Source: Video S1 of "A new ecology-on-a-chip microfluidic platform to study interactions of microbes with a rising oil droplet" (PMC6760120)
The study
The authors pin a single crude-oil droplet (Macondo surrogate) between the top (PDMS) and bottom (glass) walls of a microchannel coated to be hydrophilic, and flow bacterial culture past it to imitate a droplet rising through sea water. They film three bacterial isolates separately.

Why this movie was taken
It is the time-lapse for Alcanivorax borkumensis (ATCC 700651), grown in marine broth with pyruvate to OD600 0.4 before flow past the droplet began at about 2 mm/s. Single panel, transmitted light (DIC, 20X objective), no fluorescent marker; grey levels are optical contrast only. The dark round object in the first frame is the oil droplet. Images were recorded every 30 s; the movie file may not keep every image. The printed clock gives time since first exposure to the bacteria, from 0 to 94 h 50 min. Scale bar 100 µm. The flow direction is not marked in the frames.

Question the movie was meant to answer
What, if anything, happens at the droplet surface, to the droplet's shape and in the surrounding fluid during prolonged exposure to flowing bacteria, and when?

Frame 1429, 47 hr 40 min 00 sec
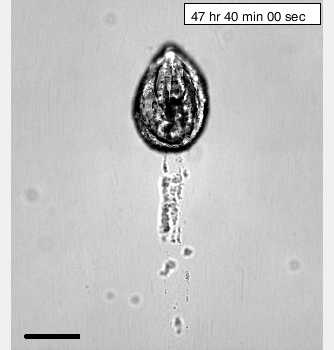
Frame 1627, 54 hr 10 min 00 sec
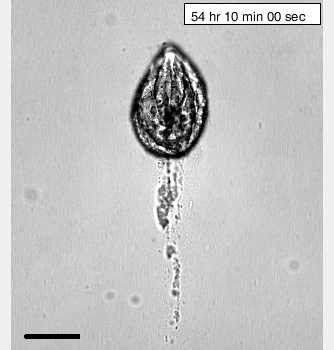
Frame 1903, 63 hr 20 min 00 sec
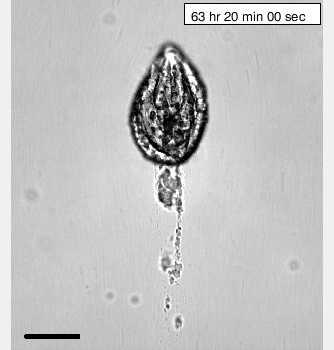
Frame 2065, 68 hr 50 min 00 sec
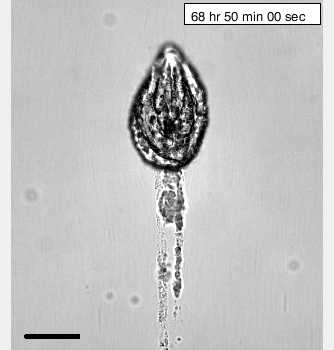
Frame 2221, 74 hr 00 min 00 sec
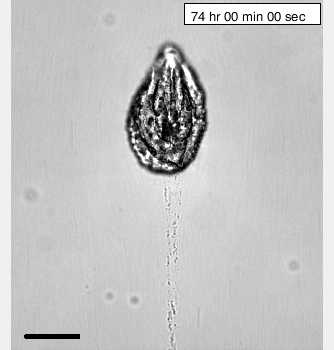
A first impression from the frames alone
The streamer mass shortens and is drawn back upstream over six hours while flow continues. Seen: the mass stays about 45 µm behind the rear until about 57 h, then its far end retracts about 35 µm toward the oil and the connecting strands shorten by 63 h; over the longer period from about 47 h it also becomes shorter and somewhat broader. This is slow and sustained, unlike elastic recoil on unloading. Inference: candidates are gradual coiling or cross-linking of polymer, shelter behind the droplet letting pre-stretched strands recoil, retractile pili linking cells, or interfacial tension rounding up a mass that contains oil. Active compaction of a biofilm streamer against flow would be unusual.

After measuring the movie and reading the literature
Tethered bacterial clump creeps upstream and compacts
In one movie of one oil droplet, a trailing clump of bacteria and slime was slowly drawn back toward the droplet and became shorter and wider over about eleven hours, then stopped and later broke away; the cause was not tested.

What could not be tested comes first: this movie gives no calibrated flow speed, load, depth or composition, and there is no second Alcanivorax movie. The movement is shown; its cause is inferred.

Behind one Alcanivorax-coated droplet, one granular mass hangs on threads in the wake. The first reader saw it shorten and return toward the oil. That is real. Static debris shows no drift, and three landmarks inside the mass move upstream between 52.6 and 63.3 h, by 15, 17 and 32 µm. The far one moves most, so the mass also shortens: landmark spacing falls from 61.8 to 43.7 µm, 29%. For the reader's own window the fall is 15 or 19%, depending on the landmarks. Width rises from about 19 to 25 px, with projected area roughly kept.

Three corrections. Retraction starts near 52.6 h, not 57 h, with a fast phase at 59.3-63.3 h. About a quarter of the approach to the oil is the droplet's rear advancing. It stops when the tether gap is nearly closed; contact is not shown. The mass then stays about four hours, slides downstream and is off the rear by frame 2086.

Of three wake bodies tracked, two moved upstream at some time. The second, a satellite, went 34 µm upstream and then reversed.

Is it flow? A streakiness proxy is low at about 59-62 h, where the fast phase begins, and the satellite reversed as the proxy rose. But the mass still retracted at 5.1 µm/h after recovery, the one tracked downstream clump sped up during the lowest-proxy window, and correlations are not significant. Flow change may contribute; alone it is unlikely. The peristaltic pumps mean the proxy may alias.

I prefer a passive viscoelastic tether under a falling load in the sheltered wake, at about 45%. Against it, no quick elastic give was measured beyond the droplet's own shift, and published relaxation near 1100 s is far too short for a single unloading. Matrix curing remains open, as does movement in depth, since the mass darkens and loses contrast. Pilus pulling, known from P. aeruginosa on mucus, has no support here.

The source text I read reports streamers forming and detaching, not retraction; Fig. 4 shows only end points and Fig. 5 is Pseudomonas. The nearest paper opened, PMC4997318, shows recoil on unloading. What is left as new is one slow event without a known unloading. Videos S2 and S3 (0 of 2) show no match, in other species.

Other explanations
1. Gradual curing, coiling or cross-linking of the matrix at constant load: about 20%. For: internal shortening and lost mesh texture, continuing at normal proxy. Against: the satellite reversed at frame 1661. No stain.
2. Out-of-plane change (tilt, fold, or move to slower fluid near a wall; depth of field ~5 µm in a 100 µm channel): about 20%. For: mass darkens and loses contrast (grey 163 to 142, SD 52 to 46); satellite blurs late. Against: all 3 landmarks move upstream, which tilt alone need not give. Untestable in one focal plane.
3. Fall or reversal of flow alone: about 7%. For: low-proxy spell ~59-62 h. Against: 1 tracked clump went downstream at 10-13 µm/h in frames 1801-1920 while the mass went up; retraction outlasted the spell. The proxy samples a pulsing pump and may alias.
4. Cell-driven pulling (pili): about 4%. Speed ~0.1 µm/min against ~0.5 µm/min for a P. aeruginosa aggregate on mucus. A. borkumensis is called non-motile in the search text for PMC10710537. Untested.
5. Interfacial tension rounding an oil-containing mass: about 4%. Final shape is irregular and granular; oil content unknown.
6. Stage drift, or loss at one end with gain at the other: excluded.

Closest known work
Nearest: PMC4997318 (passages opened): streamers in creeping flow recoil when flow is stopped or reduced, and deform nonlinearly under steady flow. Same: tethered streamer with residual elasticity. Left as new: hours-long upstream shortening and compaction, with flow not known to have stopped, on an oil droplet; 1 main event.
PMC7062730 (passages opened): same platform, Pseudomonas; streamers form, detach, bundle and cross streamlines by elasticity. No retraction in passages read.
PMC4538384 and PMC8526168, passages opened: viscoelastic streamer formation and stretching; no retraction seen in passages read.
PMC10393179 (passages opened): P. aeruginosa pili contract host mucus and draw aggregates together; faster, other species, tested with mutants.
PMC8993888 (not opened; abstract opening): Ag43 modulates compacting in E. coli aggregates.
The searches covered only openly licensed papers, by title and abstract.

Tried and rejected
- Stage drift: <=0.1 px.
- Spliced or repeated frames: no identical consecutive kept frames; the large field jump at ~741 is far outside the window.
- Far-end erosion only: rejected by landmark tracking.
- Segmented lower end: includes the separate right-hand strand, so core edge and landmarks were used.
- Streakiness as sole cause: correlations weak and non-significant, with windows that contradict it. It is not a calibrated flow measure.
- Fast elastic response to pulses: not larger than the droplet's own shift.
- S2 and S3: no traceable upstream wake clump; low sensitivity in S3.
- Could not be run: tracer speeds, depth, stains, mutants, a second Alcanivorax movie.

